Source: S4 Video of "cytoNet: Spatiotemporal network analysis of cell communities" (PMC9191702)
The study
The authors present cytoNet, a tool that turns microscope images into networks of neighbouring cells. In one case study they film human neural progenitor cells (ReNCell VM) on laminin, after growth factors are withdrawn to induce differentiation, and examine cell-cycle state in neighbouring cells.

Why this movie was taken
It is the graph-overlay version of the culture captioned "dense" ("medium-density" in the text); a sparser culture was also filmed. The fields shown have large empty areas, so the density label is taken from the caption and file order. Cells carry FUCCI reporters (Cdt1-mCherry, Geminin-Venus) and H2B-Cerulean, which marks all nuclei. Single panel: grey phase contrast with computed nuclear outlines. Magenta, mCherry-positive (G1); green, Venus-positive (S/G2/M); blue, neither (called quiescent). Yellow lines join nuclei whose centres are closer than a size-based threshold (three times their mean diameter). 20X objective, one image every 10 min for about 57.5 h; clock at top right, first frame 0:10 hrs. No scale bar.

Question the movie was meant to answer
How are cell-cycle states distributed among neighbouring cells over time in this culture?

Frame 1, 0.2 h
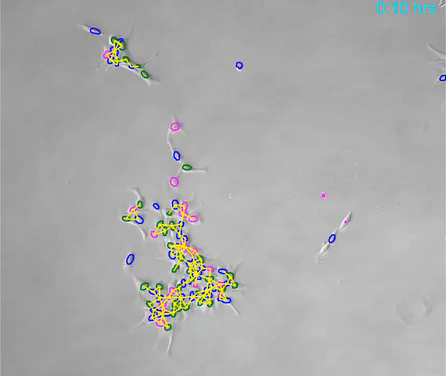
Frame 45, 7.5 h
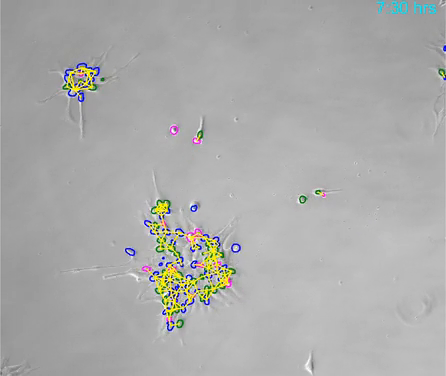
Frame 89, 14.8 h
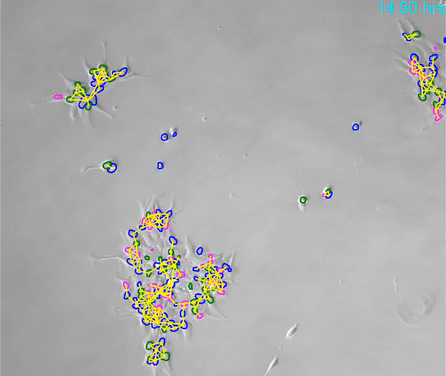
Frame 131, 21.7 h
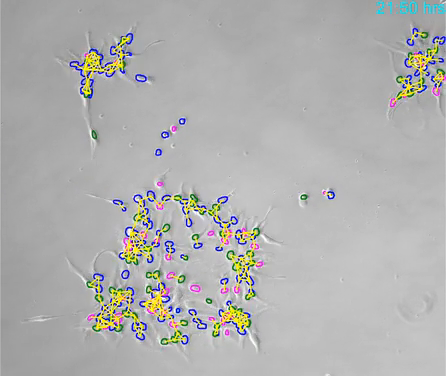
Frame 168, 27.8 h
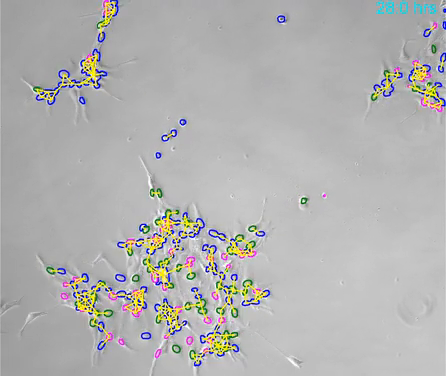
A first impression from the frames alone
The small upper cluster may cycle as a loose cohort, with waves of Geminin-rich and unlabelled phases. Frames: the cluster contains several Geminin-positive nuclei at 0.2 h and looks mostly unlabelled from about 3 to 9 h. Geminin-positive nuclei are conspicuous again at about 13 to 18 h. It looks mostly unlabelled at 21 to 26 h, gains Geminin-positive members from about 28 to 43 h, and is largely unlabelled after 48 h. The first two rises are about as far apart as a typical mammalian cell cycle. Notes 1, 2 and 12 record single phases of this but do not join them. Inference: a small group of related cells could keep partial synchrony that is averaged out in the large colony, where the shuffled-label test was run. That test looks for spatial patches at one time, so it would miss synchrony of a whole small community. Few cells, dense links over the core and cell exchange could produce the same impression.

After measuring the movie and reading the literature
Small neural cluster divides in loose waves
One small isolated group of human neural progenitor cells passes through three real waves of the DNA-replication/division state, but swings this large are what about ten independent founders and their daughters would often give by chance, and the paper already reports a stronger version in sparse culture.

First, the limits. This is one cluster of about 10-12 starting nuclei, seen through three highs. Whether its cells are related could not be tested, and the chance model came out against a need for special synchrony. The other small group in the field, at the upper right edge, does not swing as strongly (SD 0.056 against 0.113 over 12-48 h).

The waves themselves are real. S3 shows the same field as raw fluorescence, so the computed outlines could be checked. The cluster's Geminin (S/G2/M) fraction falls from 0.32 at the start to 0.21 at 3-9 h, rises to 0.40 at 12-18 h, falls to 0.08 at 25-29 h, rises to 0.27 at 34-42 h and ends near 0.06. Raw Venus area agrees (r = 0.93), and four other ways of drawing the region give the same course. The large colony simply declines. As the second and third waves end, non-green outline rises sharply while green falls, as expected if cells divided; mitoses were not counted. A background dip at 27-31 h comes after the second fall is complete.

Against size-matched compact colony groups the cluster swings from the 11th percentile to the 85th, to the lowest, to the 92nd, and its variation exceeds nine of nine moving colony subgroups. But colony groups exchange cells, whereas the island is nearly a closed family. I therefore simulated closed groups whose founders start at independent phases. Ten founders match or exceed the observed swing in about half of runs, twelve in 43%, sixteen in 26%, sixty never. Requiring the observed 20 h recurrence too leaves 32% for ten or twelve. Tightly synchronised founders would swing much more; loosely synchronised ones also fit. Model parameters are assumed. So chance founder phases plus sister timing suffice; modest extra synchrony is not excluded, and coupling has no specific support.

The sparse field is a positive control: two of two clusters swing almost completely (range 0.88 and 1.0) and out of phase with each other.

The paper reports that sparse-culture synchrony and explains it by clonality; it calls the medium-density culture heterogeneous, using a pooled score and panels cropped to the colony. S3 Fig shows segmentation only. The island's time course is not plotted. Correlated cycle lengths among relatives (PMC7018508) and loss of synchrony through cycle variability (PMC10313040) are established. What is left is a weaker single instance of a known effect. Tracking many isolated clusters with counted founders would be needed to show more.

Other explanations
1. True partial synchrony from shared clonal origin. For: 2 of 2 sparse clusters are far more synchronous (Geminin fraction range 0.88 and 1.0), which the paper ascribes to clonality; loose founder synchrony fits here. Against: not needed for the amplitude; frame 1 already mixes Venus, mCherry and unlabelled nuclei. Relatedness could not be tested. About 22%.
2. Active cell-to-cell coupling or local signal. For: nothing specific. Against: Venus+ and mCherry+ neighbours coexist for hours at 33-42 h; the two sparse clusters are out of phase, which argues against a shared medium or temperature cue there but not against coupling within a cluster. About 3%.
3. Entry and exit of cells. For: part of the chain reaches the top edge at ~25-30 h and a cell enters from the top at ~30-33 h. Against: excluding the top edge or keeping only the largest connected component leaves the waves unchanged. About 3% as sole cause.
4. Outline, illumination or display artefact. For: the green background dips at ~27-31 h. Against: the fall is complete by ~25.5 h while background is high; correlation with corner background is 0.18; raw and outline measures agree at 0.93. About 2%.

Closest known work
Nearest: PMC9191702 (source; opened): same cells and phenomenon, synchronised small groups in sparse culture explained by clonality. Left as new: the time course of one small group inside the medium-density field, and a founder-number null for it.
PMC7018508 (opened at passages): correlated cycle lengths of sisters and cousins in neuroblastoma and mouse embryonic stem cells; the inheritance mechanism, not FUCCI waves in a group.
PMC10313040 (opened at passages): synchronised HeLa cells lose synchrony at a rate set by cycle-length variability; same damping, after chemical block.
Work on clonally related neocortical progenitors cycling together (the paper's refs 28, 29) was seen only as cited, not opened. Searches found nothing closer.

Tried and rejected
Tests the synchrony claim needs that could not be run: lineage tracking, founder relatedness, and replication across many isolated clusters; overlaid edges, 10-min motion and a 446-pixel film make identities unreliable, and no second dense field exists. Mitoses and exact nuclear counts were not made; no per-cell neighbour score was recomputed.
Came out against the claim: closed-founder simulation; upper-right group, SD 0.056.
Rejected: hidden outlines (raw Venus agreement); region choice and edge traffic; dimming and duplicated frames (background dip follows the fall; smallest frame difference 3.4 grey levels).
A check returned no output and was rewritten as a check.

